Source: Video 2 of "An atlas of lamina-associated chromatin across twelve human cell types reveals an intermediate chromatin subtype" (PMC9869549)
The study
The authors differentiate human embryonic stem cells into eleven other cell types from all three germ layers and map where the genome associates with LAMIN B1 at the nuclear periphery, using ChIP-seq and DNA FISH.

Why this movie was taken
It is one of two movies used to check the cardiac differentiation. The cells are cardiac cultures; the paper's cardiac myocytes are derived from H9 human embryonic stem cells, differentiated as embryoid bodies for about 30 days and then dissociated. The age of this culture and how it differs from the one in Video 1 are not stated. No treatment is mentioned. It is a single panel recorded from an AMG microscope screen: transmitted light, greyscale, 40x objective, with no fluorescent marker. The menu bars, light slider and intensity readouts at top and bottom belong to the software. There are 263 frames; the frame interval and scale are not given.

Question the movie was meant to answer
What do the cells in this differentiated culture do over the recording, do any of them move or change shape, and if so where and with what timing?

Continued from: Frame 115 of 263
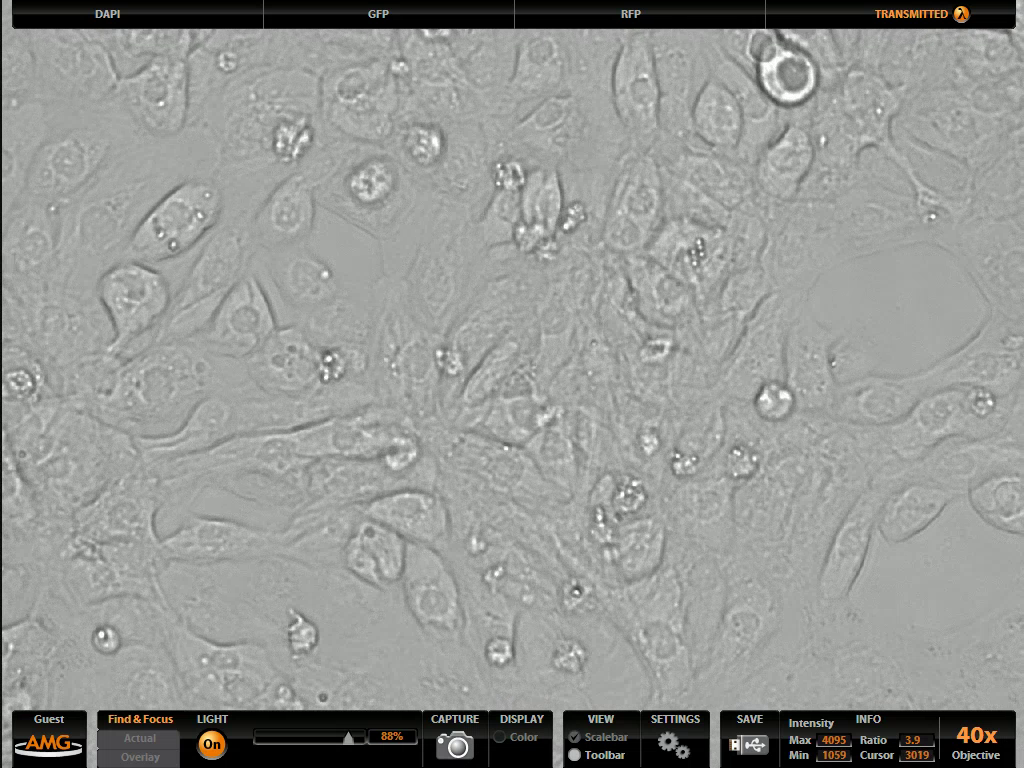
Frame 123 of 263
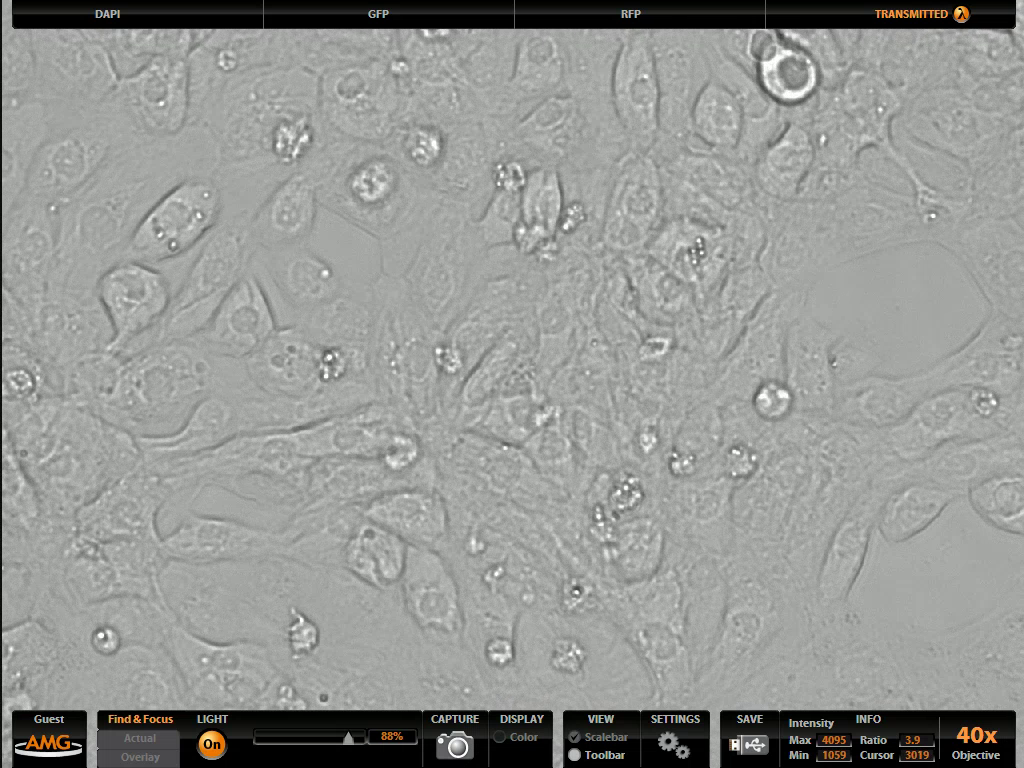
The beating cells have relaxed again, ending the contraction that began at about frames 108 to 109. Strain is still present along the large gap at frame 116, eases over the next few frames and is largely gone by about frame 120, after which the layer is nearly still. The nucleus under the granule cluster becomes clearer, granules between the centre and the large gap move back toward the centre, those beyond the gap move outward, and the gap widens. The refractile body, which had swung past its resting place toward the gap at frames 115 to 116, settles back.

The last part of the return is slow, with granules creeping for several more frames. This suits muscle: calcium is released abruptly, but SERCA and sodium–calcium exchange need time to lower it before cross-bridges detach. Elastic recoil of adhesions and stretched neighbours probably then restores cell length. The gap's margins spring back on both sides, so thin cells there may be carried passively, although the band between them has also lengthened and may itself have been contracting. The strained phase lasted well under half a cycle, leaving the longer rest that a slow pacemaker would produce.

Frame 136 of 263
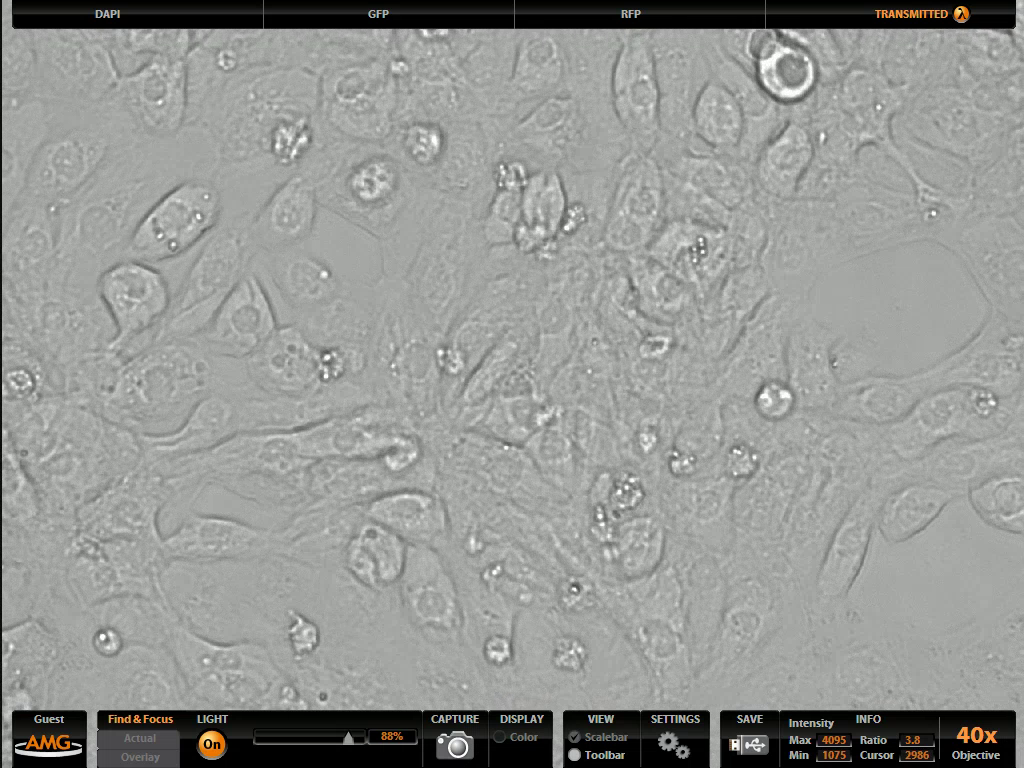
The beating cells stayed at rest through most of this interval and then fired another contraction. The crowded layer is almost motionless from frame 123 to 135; at frame 136 the small cell beside the upright, granule-flanked one has its rounded outline back, the nucleus under the granule cluster is less distinct, and the far margin of the large gap has moved inward.

Onset at frame 136 makes this cycle about 27 frames, the longest so far, after about 22, 20, 25 and 23. One long interval does not establish slowing: a pacemaking myocyte may have taken longer to depolarize to threshold, or the screen recording may have spaced these frames more closely in time.

The refractile body shifts away from the large gap by about as much as its neighbours move, without obvious change in its own shape, while the cell below it gains a sharper edge. The body is probably passive cargo on, or tethered to, a moving cell, showing that displacement reaches well beyond whichever cells generate force.

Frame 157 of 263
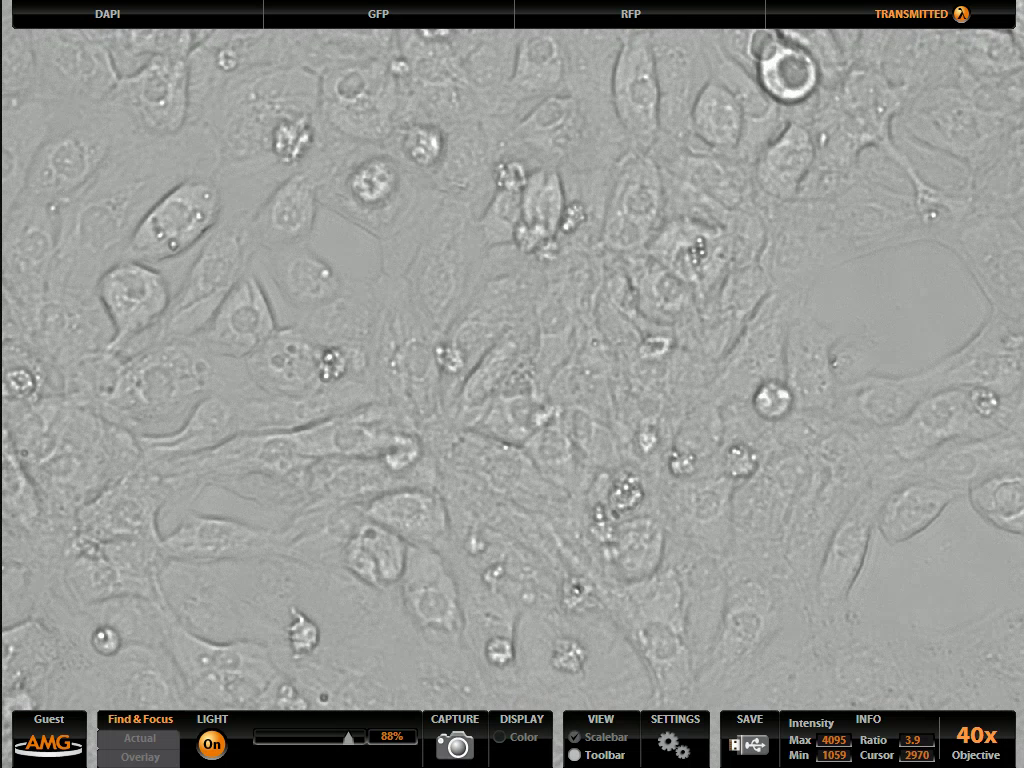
The beating cells have finished the contraction that began at frame 136, rested, and may be just starting the next one. Strain is still held at frame 139, has largely eased by frame 143 and is gone by frame 147; the layer then stays nearly still through frame 155. The nucleus under the granule cluster is clear again, the small cell beside the upright one has lost its rounded outline, and the large gap has widened. At frames 156 to 157 the refractile body and the nearby centre shift very slightly in the direction that opened earlier beats.

Frame 157 is 21 frames after the last onset, as long as the shorter cycles, so a new beat would not be early. If a myocyte sets the pace, its membrane is probably near or just past threshold.

At rest, the polygonal bare area on the opposite side of the centre shows a sharper straight margin toward the centre. During the beat the flat cells beyond that margin were drawn out by a few percent while the pale nucleated cell on its other side narrowed. The margin may therefore fade because those flat cells are stretched and thinned, although focus could contribute.

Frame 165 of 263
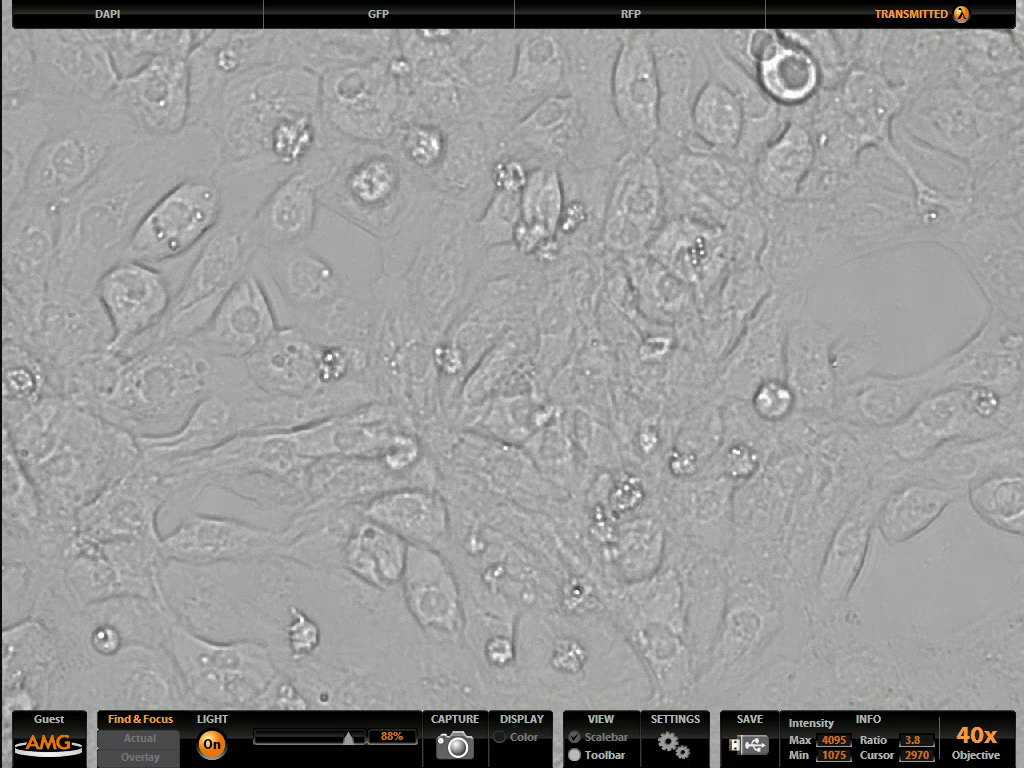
The cells have fired a complete contraction and are almost back at rest by frame 165. The slight shifts at frames 156 to 157 grow abruptly into full strain at frame 158; it holds to about frame 161, falls over the next few frames and leaves only a trace now. Granules on either side of the centre and beyond the large gap move as far as in earlier beats and in the same opposing directions, and the band along the gap shortens by about 2.6%. The refractile body again moves away from the gap, then swings past its resting place at frame 161 before settling.

The onset comes about 22 frames after the last, so the previous 27-frame cycle was not the start of progressive slowing. If a myocyte sets the pace, this is probably ordinary beat-to-beat variation.

The straight margin of the polygonal bare area has softened again and has not fully sharpened by frame 165, as though the flat cells beyond it are still regaining their shape; focus could look similar. No cell crawls or detaches, so attachments withstand the repeated load.

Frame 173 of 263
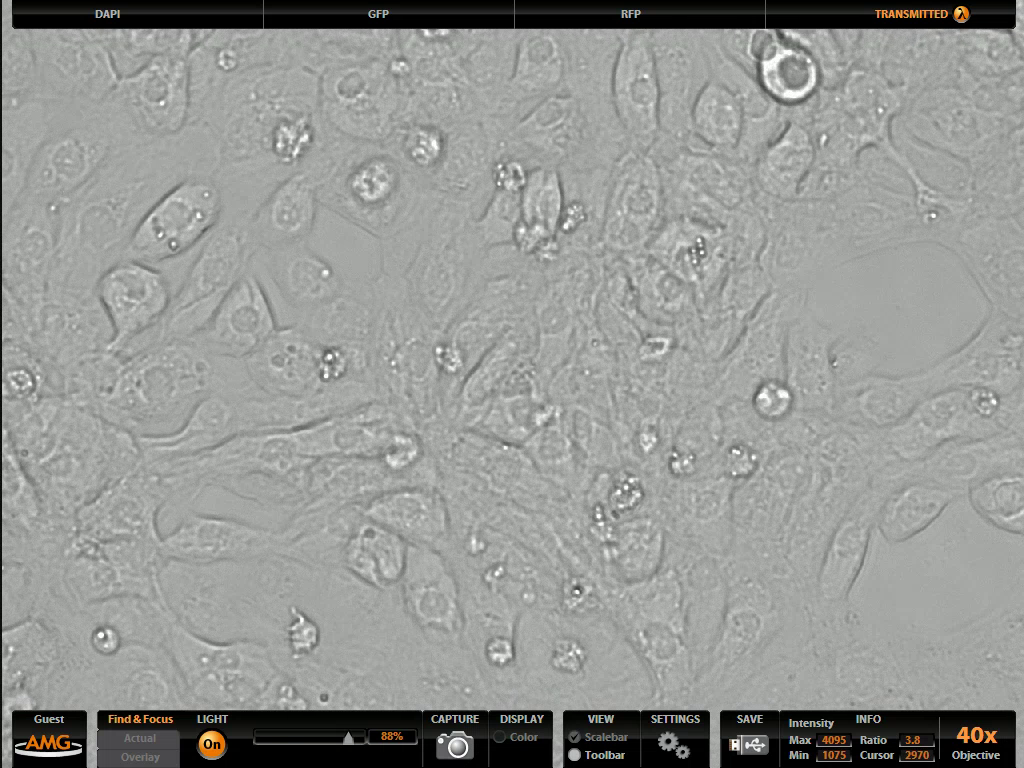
The cells are resting between beats, because almost nothing moves between frames 165 and 173. Granules in the crowded centre keep their positions and the refractile body is unchanged, apart from a last slow creep of bodies beyond the large gap. The straight margin of the polygonal bare area is sharper again, and the far margin of the large gap is a little clearer. This fits bordering cells returning to their resting shape after being strained, though a small focus change could do the same.

The firm edge of the cell below the refractile body persists at rest, so that edge on its own does not mark contraction.

With the last onset at about frame 158, cycles of 20 to 27 frames would put the next beat around frames 178 to 185. A quiet layer now is therefore expected: if myocytes set the rhythm, calcium is probably low and the pacemaking cell is still depolarizing toward threshold.

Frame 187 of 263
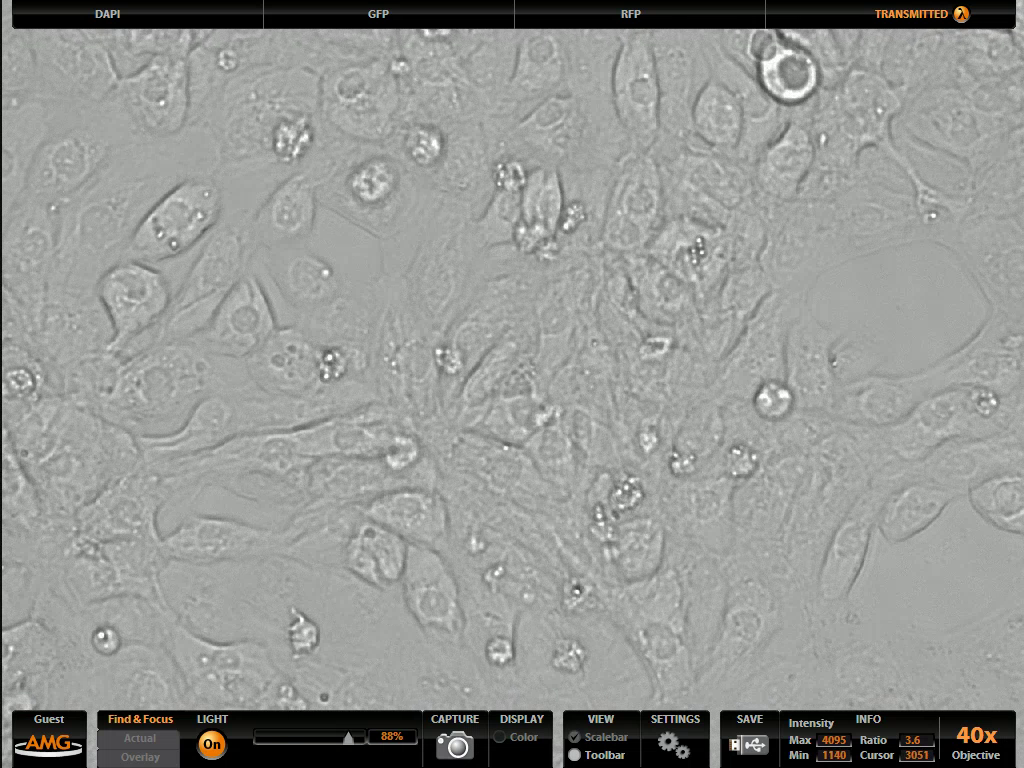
The cells have fired another contraction and relaxed again, so frames 173 and 187 look alike because they bracket a whole beat. The layer stays quiet to frame 177. At frames 178 to 179 the upright, granule-flanked cell and the nucleated cells in the crowded centre shift and firm at their edges, and the band along the large gap shortens. The movement is as large as in earlier beats. Strain persists to frame 184 and eases at frames 185 to 187, when the gap's margin is clear again. The intensity readouts also update at frame 179, but a display change would not move granules in opposing directions.

This onset comes about 20 frames after the one at frame 158, among the shortest cycles here. Positions are almost identical at frames 181 to 184, so the long hold is probably a stalled screen image as much as sustained shortening. The flank away from the gap recovers by frame 185, ahead of the gap cells. If a myocyte sets the pace, its slow depolarization keeps reaching threshold at fairly steady intervals. The near-complete return again suggests mainly elastic strain, with attachments intact.

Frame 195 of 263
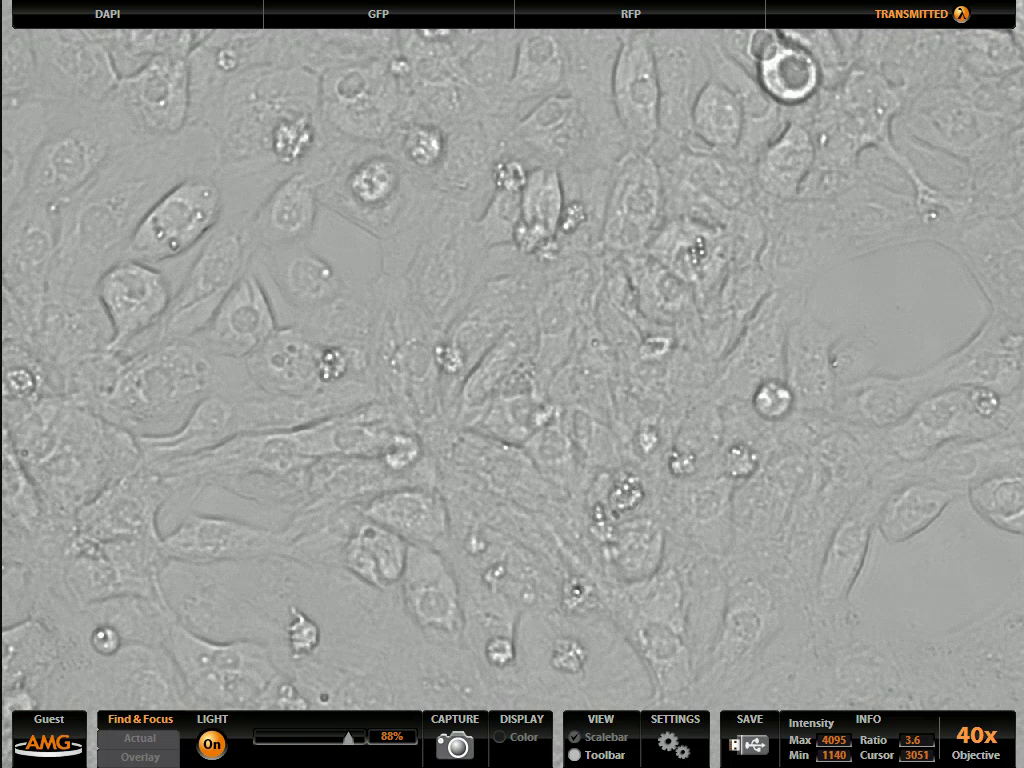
The cells are finishing their relaxation and resting between beats. The crowded centre barely changes from frame 187 to 195: granules, nuclei and the small cells beside the upright one hold their positions, with no new abrupt shift. Beside the refractile body, the rounded cell outlines soften a little further while the body itself stays put. Bodies beyond the large gap still creep slightly outward. This probably reflects the last strain draining out of the layer as the remaining cross-bridges detach and the thickened cells flatten, although a slight focus change could alter the outlines in the same way.

A quiet layer is expected here. With the last onset at about frame 178, cycles of 20 to 27 frames put the next beat at roughly frames 198 to 205. If a myocyte sets the pace, its calcium is probably low and its membrane is depolarizing slowly toward threshold. The lack of movement in any cell also suggests that the non-muscle cells are not visibly crawling or contracting on their own at this timescale.

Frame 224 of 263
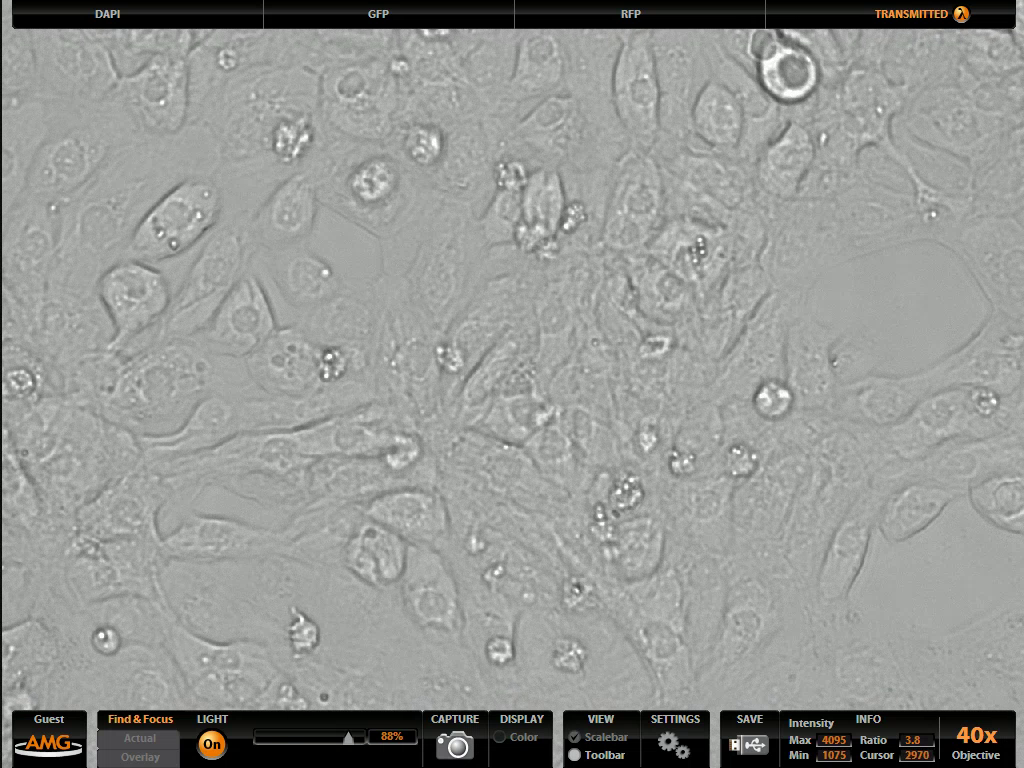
The cells have completed one full beat and rested, and another is probably just starting at frame 224. The beat begins at frames 202 to 203, when the polygonal cell below the crowded centre gains a stronger upper edge, granules on either side of the centre move outward and those beyond the large gap move inward, about as far as in earlier contractions. The flank away from the gap recovers first, the refractile body swings past its resting place at frames 204 to 207, and the rest of the layer lets go at frames 208 to 210. It then stays quiet through frame 222. The intensity readouts update at frame 219, and no displacement accompanies that change.

At frames 223 to 224 the refractile body and the crowded centre shift slightly in the direction that opened earlier beats, so the next contraction may be under way.

The beat at frame 202 comes about 24 frames after the last, within the range seen so far. If myocytes set the pace, the quiet phase is diastole, with calcium low until the pacemaking cell reaches threshold again.

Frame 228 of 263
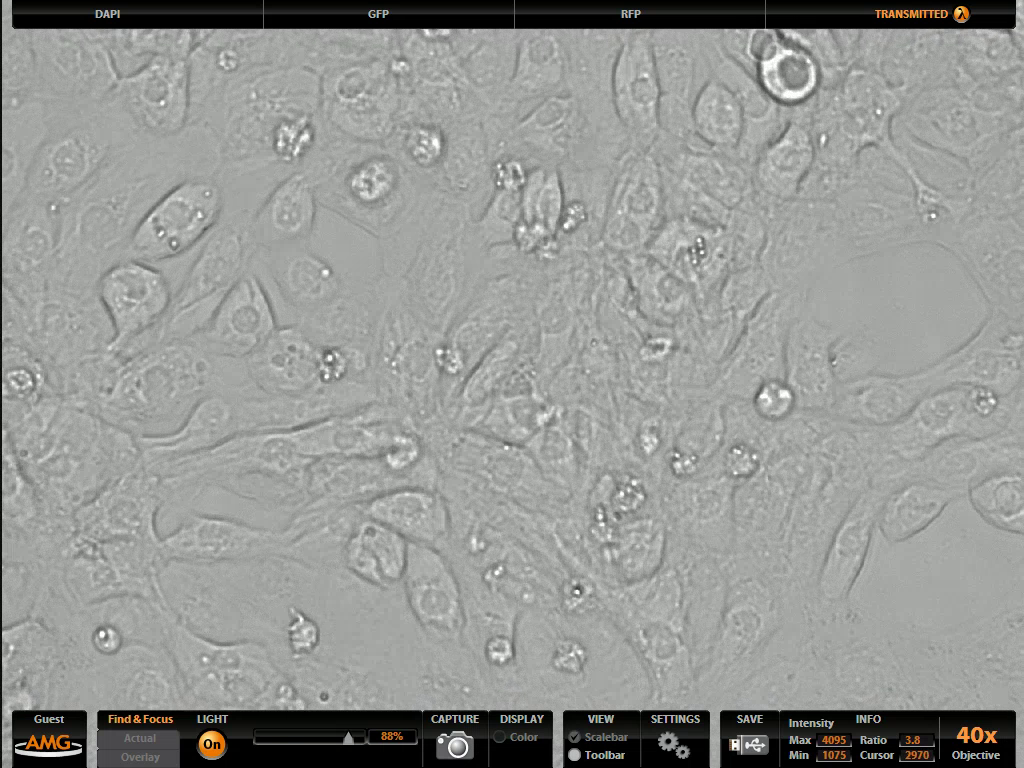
The beating cells have contracted and are already letting go, in a beat like the earlier ones. The slight shifts at frames 223 to 224 jump to full strain at frame 225: the nucleated cell under the granule cluster darkens at its edge, the granular body near the large gap moves toward that gap, the opposite flank moves outward, and the gap's far margin moves inward. The strain persists to frame 227. By frame 228 the flank away from the gap has recovered and the gap cells are about halfway back, while the small cell beside the upright one still has a tapered outline.

This onset comes about 23 frames after the last, which supports a fairly steady pacemaker, probably in one or more myocytes. The opposing shifts show that contraction loads neighbouring cells through their junctions and attachments, as well as thickening cells locally. The repeated order, with the flank opposite the gap releasing before the gap cells, suggests that regions differ in when they relax or in how they are pulled; a random jolt to the dish would not reproduce it.

